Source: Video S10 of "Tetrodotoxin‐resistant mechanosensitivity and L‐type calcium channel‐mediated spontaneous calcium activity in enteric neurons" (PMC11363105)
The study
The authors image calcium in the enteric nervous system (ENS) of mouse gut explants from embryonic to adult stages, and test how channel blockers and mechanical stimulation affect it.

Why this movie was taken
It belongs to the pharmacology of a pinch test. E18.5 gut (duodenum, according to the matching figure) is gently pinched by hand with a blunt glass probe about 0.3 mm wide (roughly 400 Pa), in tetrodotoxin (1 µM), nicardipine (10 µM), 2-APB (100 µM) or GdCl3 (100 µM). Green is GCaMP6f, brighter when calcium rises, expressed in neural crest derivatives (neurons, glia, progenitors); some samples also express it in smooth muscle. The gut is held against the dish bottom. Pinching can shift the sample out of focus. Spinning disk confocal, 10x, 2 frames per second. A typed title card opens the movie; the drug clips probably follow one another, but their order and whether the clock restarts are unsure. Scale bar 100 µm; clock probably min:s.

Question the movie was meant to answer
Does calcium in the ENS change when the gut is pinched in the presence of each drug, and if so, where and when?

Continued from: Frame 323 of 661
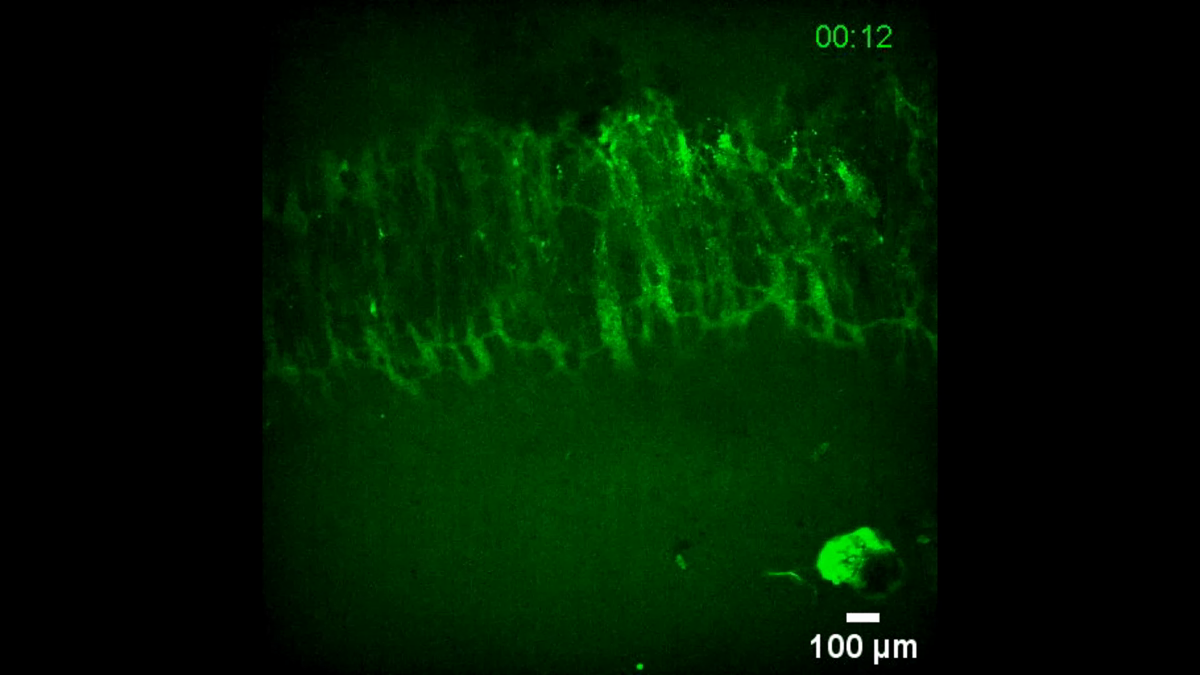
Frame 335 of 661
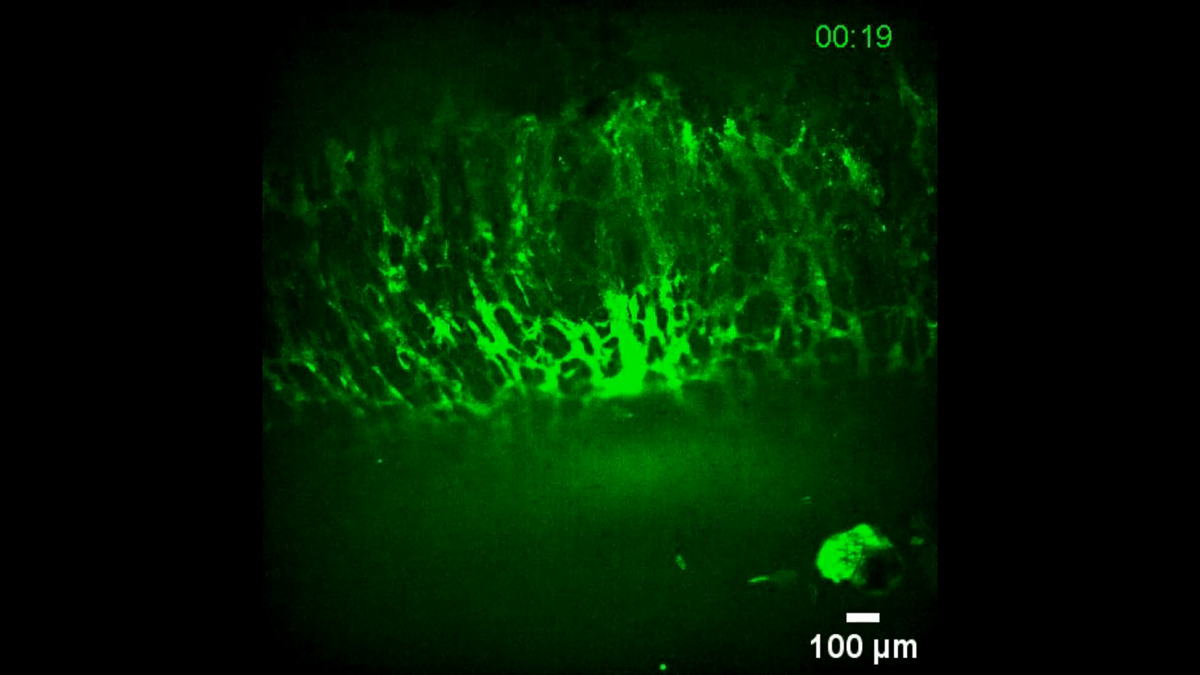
The enteric network responds to the pinch in nicardipine, so L-type channels are not essential for the calcium rise. At 00:13 the probe flattens the gut to at least one and a half times its apparent width, and an intense GCaMP6f ring surrounds a dimmer centre about 0.3 mm across, as wide as the probe. Cells at the edge may feel the steepest strain, though compression and focus also shape this ring.

By 00:14 the wall has sprung back, yet crest-cell strands and cross-links along the near flank shine far above rest for about a millimetre, a rise completed within roughly two seconds. A separate group of cells partway across the gut joins them, while most of the opposite flank changes much less. The glow beyond the near border may be pinched wall curving out of focus.

From 00:14 to 00:18 strands distant from the pinch begin to dim, while those nearest it stay saturated, with no clear advancing front. Stray light is raised during these seconds, so the general darkening at 00:19 is not calcium leaving cells. The strands also draw back together along the gut, from slightly stretched to about their resting spacing, which may be elastic recoil.

Mechanosensitive entry or store release probably drives the rise; unblocked spikes and N-type channels could help extend it.

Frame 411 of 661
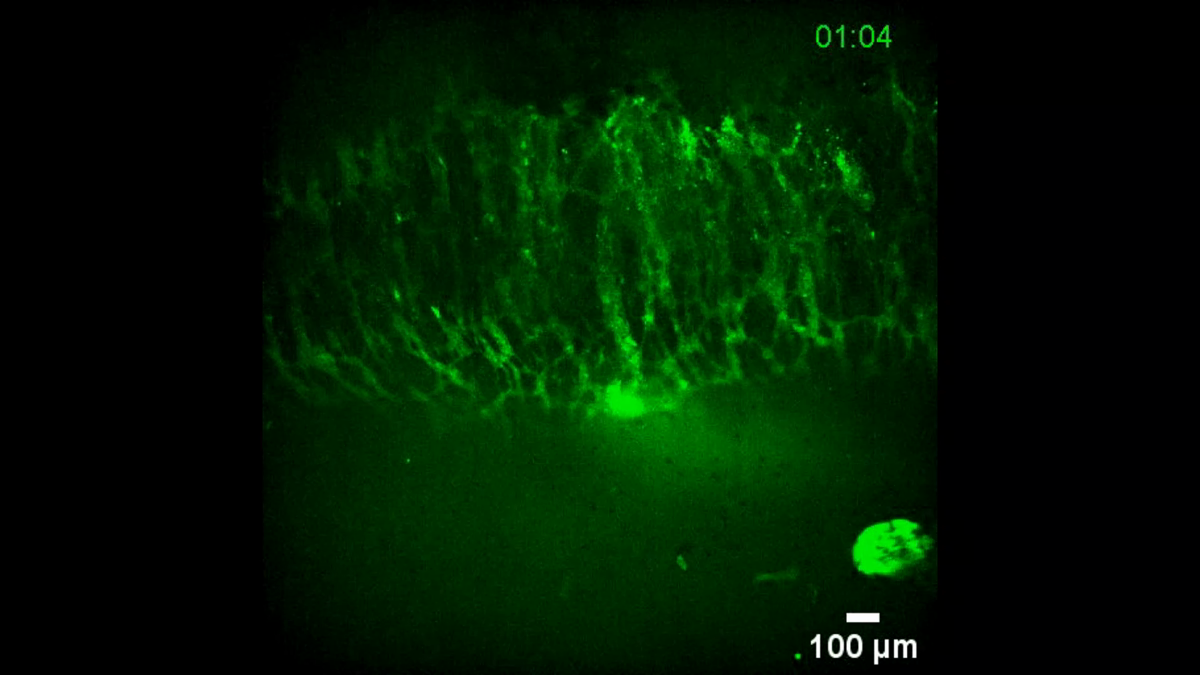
The enteric network clears its pinch-evoked calcium in nicardipine while the gut shortens, and the active zone shrinks toward the pinch site. A few cross-links on one side of the site brighten slightly at 00:27, but no broad later recruitment follows and the opposite flank stays near rest. The outer strands of the near flank fade first. By 00:42 the saturated mesh is reduced to the pinch site and one adjoining strand, and by 01:04 to a core about 0.1 mm wide. Cells closest to the probe probably took in the most calcium or were injured, so they clear it last. The strands stay sharp, so focus explains little of this.

Strands on both sides converge along the gut until about 00:35, ending roughly 5% closer than before the pinch, so this is more than recoil to rest length. It may be muscle contraction by a route that does not need L-type channels, such as store release; passive slippage is also possible.

The diffuse glow outside the gut needs correcting: the patch seen at 00:19 fades, so it was probably not curved wall. From about 00:37 a new haze grows outward from the core. This could be GCaMP6f leaking from ruptured cells into calcium-rich bath, although out-of-focus light remains possible.

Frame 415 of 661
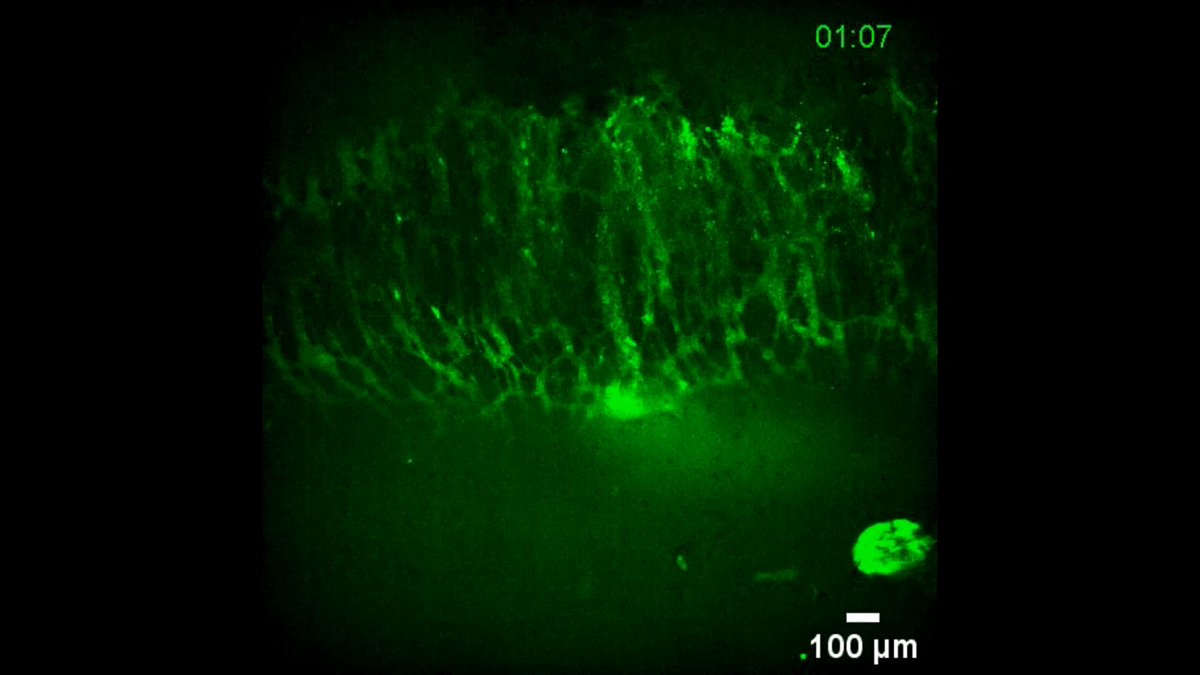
The crest-cell network in nicardipine stays in the slow tail of its recovery, with no clear change between 01:04 and 01:07. GCaMP6f holds its level in the ganglion-like strands and cross-links, and no strand brightens anew. A second wave is therefore not under way, and the remaining clearance is too slow to register in three seconds. The core at the pinch site stays near saturation, which still fits injured or calcium-overloaded cells better than repeated firing.

The haze beside the core also persists, broad and offset to one side, reaching several hundred micrometres into the bath. A protein the size of GCaMP6f would diffuse only about 0.1 mm in the time since the haze appeared, so if it is reporter leaking from ruptured cells, bath flow must probably be carrying it. Light from material outside the focal plane remains an equally reasonable explanation, so the haze is weak evidence for lysis.

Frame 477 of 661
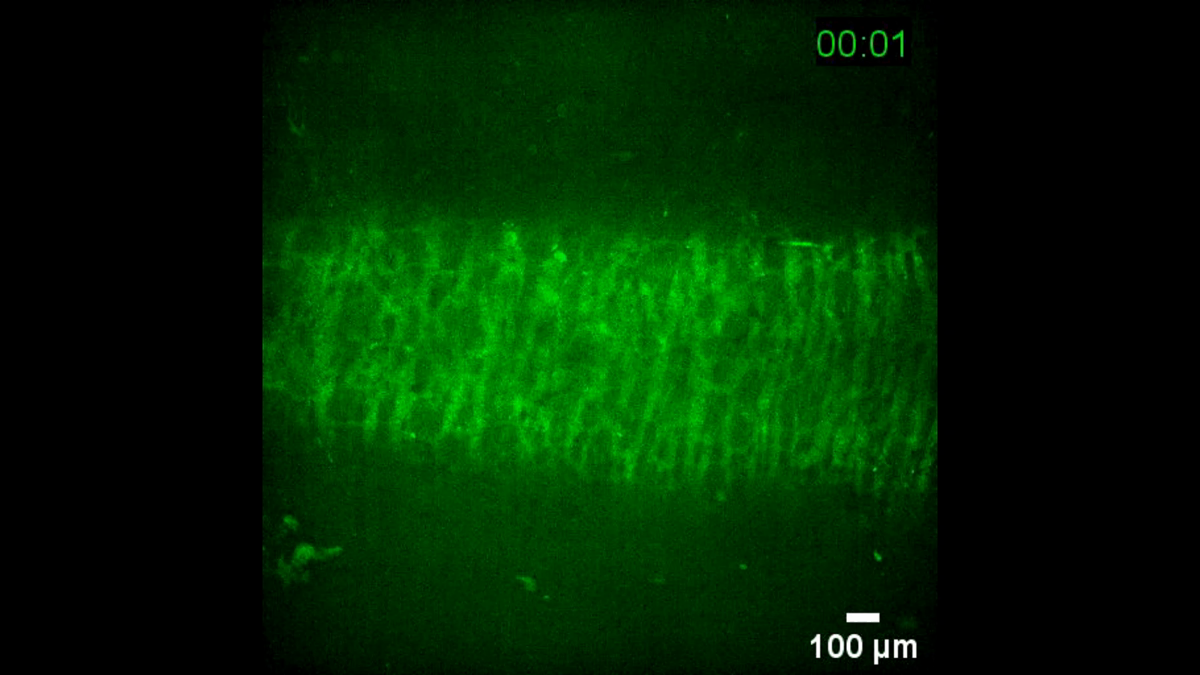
The enteric network is now that of another duodenum, one second into its clip (00:01) in 2-APB, so its differences from the nicardipine gut are not a response. The movie's card gives 20 µM rather than the 100 µM in the background. The dose matters: in other cells, 20 µM strongly inhibits store-operated entry but often blocks IP3 receptors only partly, and it can also affect TRP channels and some gap junctions.

The crest cells form closely spaced circumferential strands across a gut about 0.7 mm wide, with fairly even, moderate GCaMP6f and no saturated patch. They therefore appear to be at rest, with neither a pinch nor a hot spot evident. Signal also fills many gaps between strands, probably from out-of-focus plexus or muscle expression.

Sodium spikes and L-type channels should remain available. A smaller or shorter-lived pinch response would suggest that stores or store-operated entry help sustain it; a strong one would not exclude IP3 receptors if the dose is 20 µM.

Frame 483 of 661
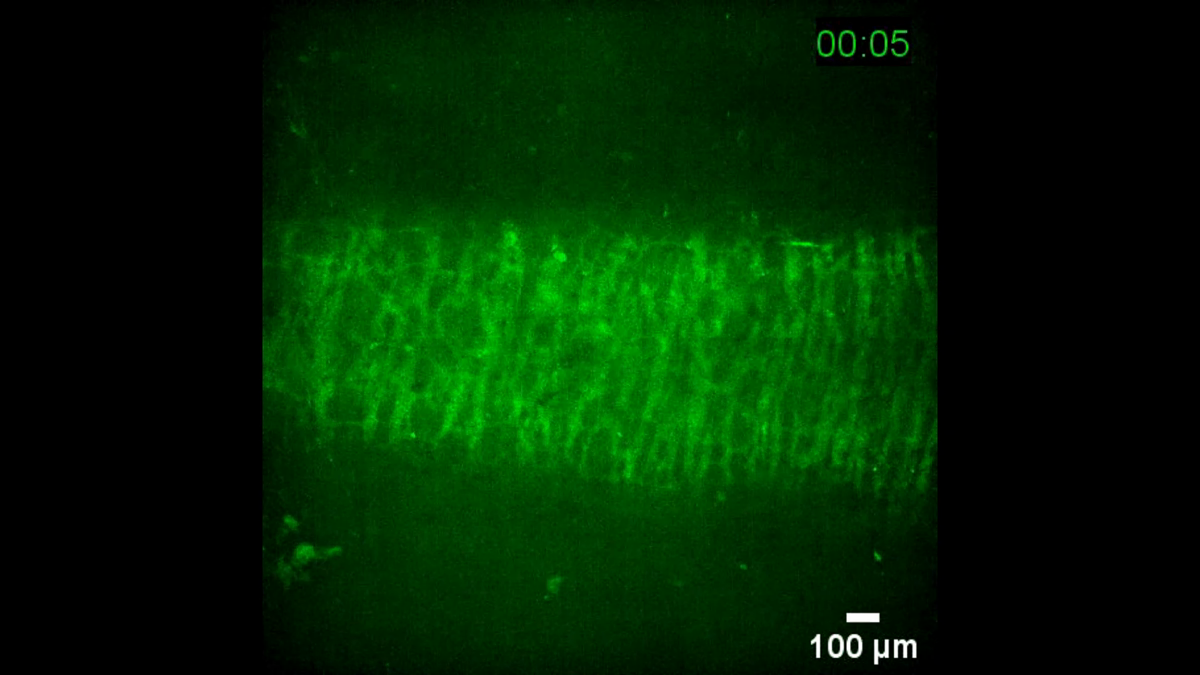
The crest-cell network remains at rest in 2-APB from 00:01 to 00:05. The circumferential strands and the fine fibres joining them keep their GCaMP6f levels, and no ganglion brightens lastingly above its neighbours. The gaps between strands look slightly clearer, but this small, diffuse change fits a slight focus shift better than calcium leaving a particular cell group. With no pinch evident, this level serves as the baseline.

The gut wall also stays still, although L-type channels should be available to the muscle here. My earlier reading of stillness in nicardipine as support for L-type block therefore weakens: quiet spells of this length may be ordinary, or 2-APB may itself quiet the muscle by reducing store release.

A loose particle drifts through the bath at roughly 20 µm per second while the gut stays put. Similar flow could plausibly have carried leaked reporter in the nicardipine clip, though it does not show that cells lysed.

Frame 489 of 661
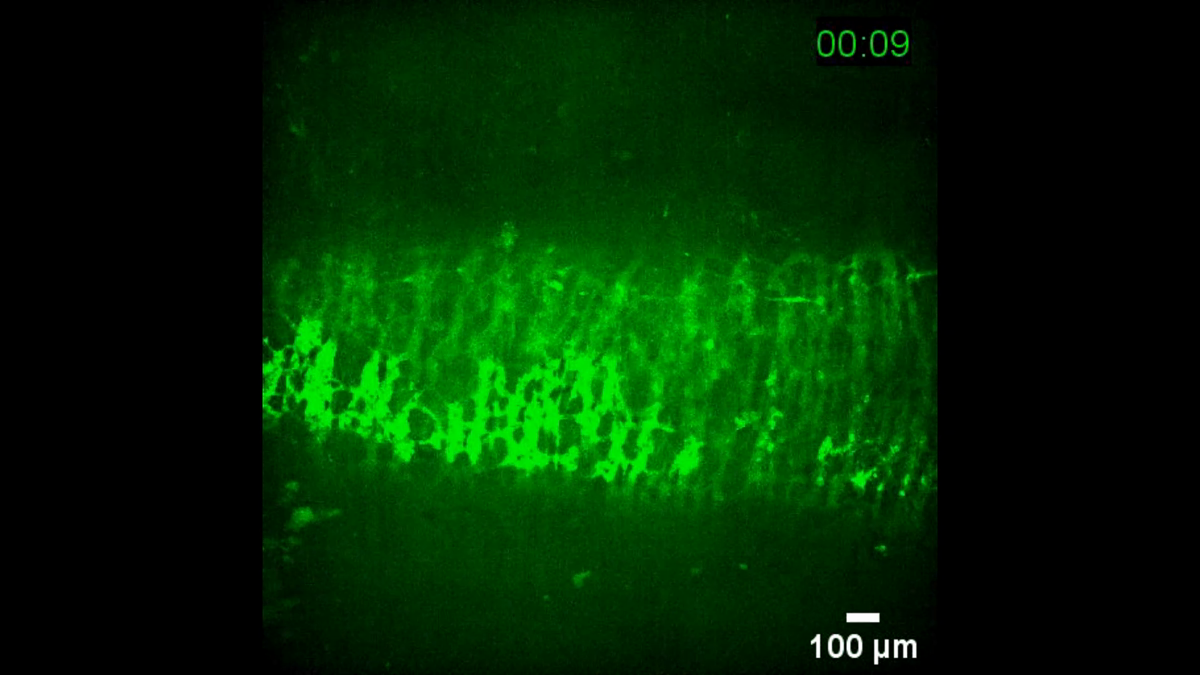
The enteric network responds strongly to the probable pinch in 2-APB, and the response builds in steps. At 00:06 the gut shifts and blurs as if pressed, though the probe is not visible and only a few cells along one flank brighten. By 00:07 the wall has settled and separate clusters of strands along that flank exceed rest; by 00:09 cells between them have joined a saturated mesh about 1.3 mm long, with a weaker group farther along. The opposite flank stays near rest, so refocusing cannot explain the rise, and the open mesh points to plexus rather than muscle.

GCaMP6f responds faster than this, so the delay probably reflects calcium accumulating or neighbours being recruited. Several starting clusters fit uneven strain opening mechanosensitive channels, with unblocked spikes, calcium channels or ATP perhaps filling the gaps. Store-operated entry therefore seems unnecessary for the onset, but at 20 µM IP3 receptors may still contribute.

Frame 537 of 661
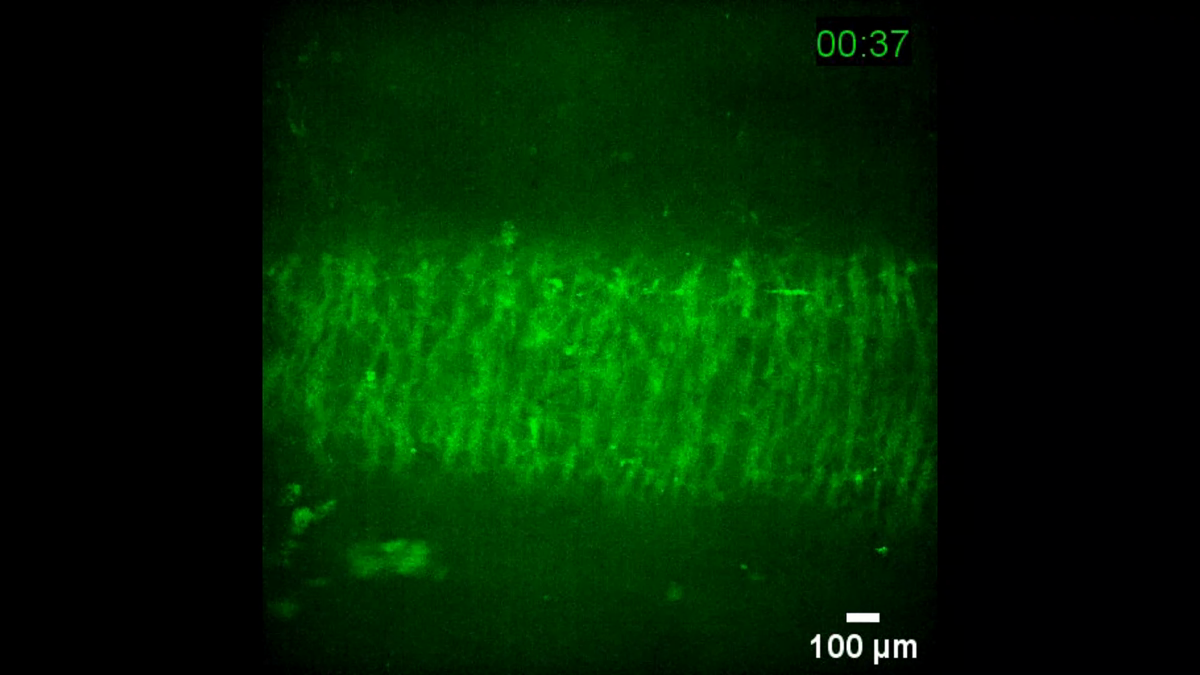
The enteric network clears its pinch-evoked calcium quickly in 2-APB. Crest cells along the responding flank hold a saturated mesh until 00:13, with little further recruitment, but by 00:18 most have dropped sharply, leaving scattered groups. Only a few small spots still stand out at 00:23, and they fade by 00:37. The strands stay visible in place, so lost focus cannot explain the collapse, although a slight focus shift may soften them and lift the surrounding haze.

In the tetrodotoxin and nicardipine clips, cells near the presumed pinch site stayed bright for about a minute, whereas no such core remains here. That need not be an effect of 2-APB: in a companion movie of an untreated E18.5 gut, most of the pinch response also fades within about 20 seconds and leaves no lasting core. A gentler pinch that injured fewer cells, or a pinch site outside the field, could explain the difference.

The wall also behaves differently. After the pinch the strands keep their spacing along the gut to within about 1%, whereas they closed up by about 5% in tetrodotoxin and nicardipine. The muscle may have failed to contract because 2-APB limits store release or store-operated entry, or because this pinch was milder; one gut per drug cannot decide.

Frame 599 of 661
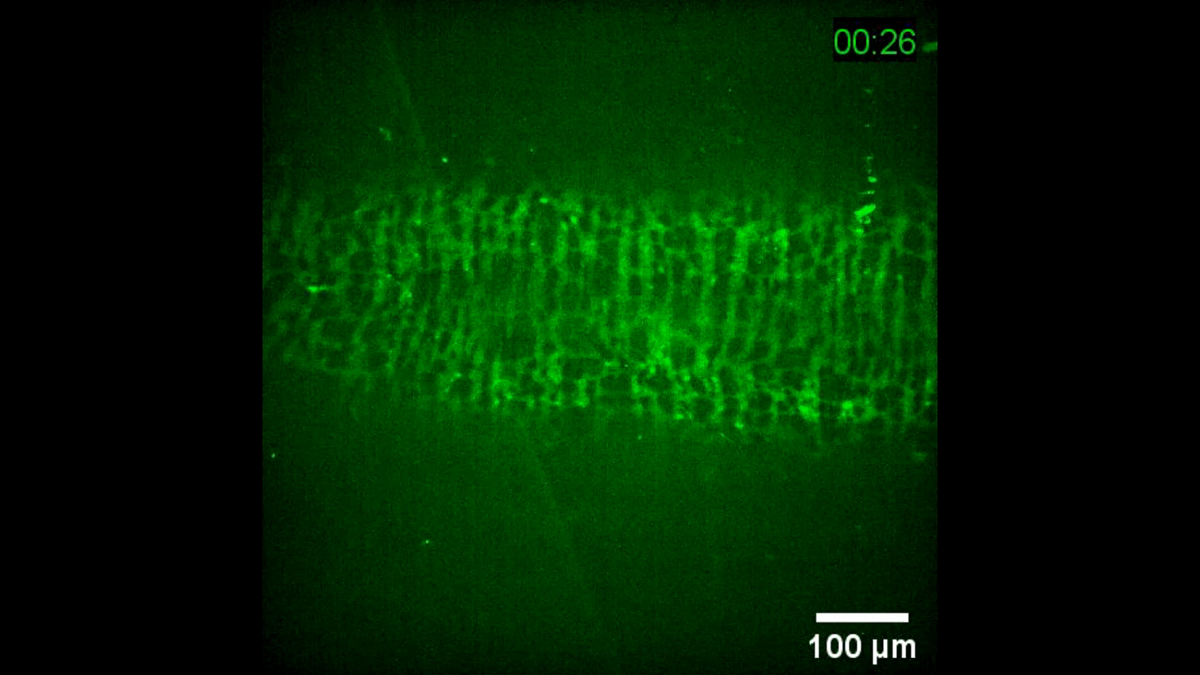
The enteric network is now that of another duodenum, bathed in 100 µM GdCl3, and its crest cells appear to be at or near rest. GCaMP6f is moderate across the circumferential strands and their cross-links; the somewhat brighter small groups along one flank form no saturated patch, and the wall shows no indentation. The clock already reads 00:26, however, so a response finished before this view cannot be excluded. The scale bar implies a gut only about 0.25 mm wide, oddly narrow for this stage, so I would not trust distances here.

Gadolinium should block Piezo and many other stretch-activated channels, but it also inhibits voltage-gated calcium channels and store-operated entry. A lost pinch response would therefore not identify Piezo alone. A preserved one could reflect store release, membrane injury or incomplete block, since phosphate and bicarbonate, if present in the bath, precipitate gadolinium and lower its free concentration.

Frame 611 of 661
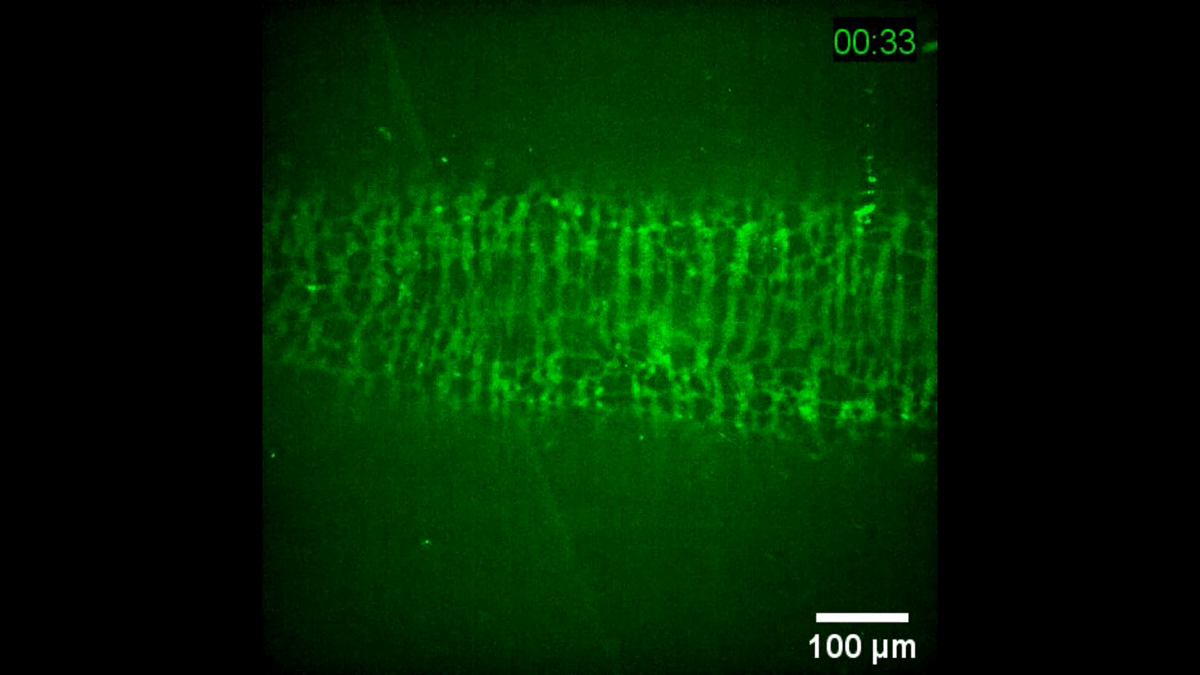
The crest-cell network remains quiet in GdCl3 from 00:26 to 00:33, with no pinch evident and no ganglion rising lastingly above its neighbours. From about 00:30 the strands and a few spots along the far border look crisper while the gaps between them darken. This happens across the segment at once and without a spreading rise, so it fits a slight focus shift better than calcium entering cells.

GCaMP6f also shows no decline across the strands over these seven seconds. That makes the early recovery from an unseen pinch unlikely and favours a resting baseline, although a slow late tail would be hard to detect in so short a stretch.

The wall keeps its position, so no contraction is apparent. Gadolinium could quiet muscle and neurons by blocking calcium channels, but the 2-APB gut was just as still before its response. Quiet alone therefore says little about whether the drug is working.

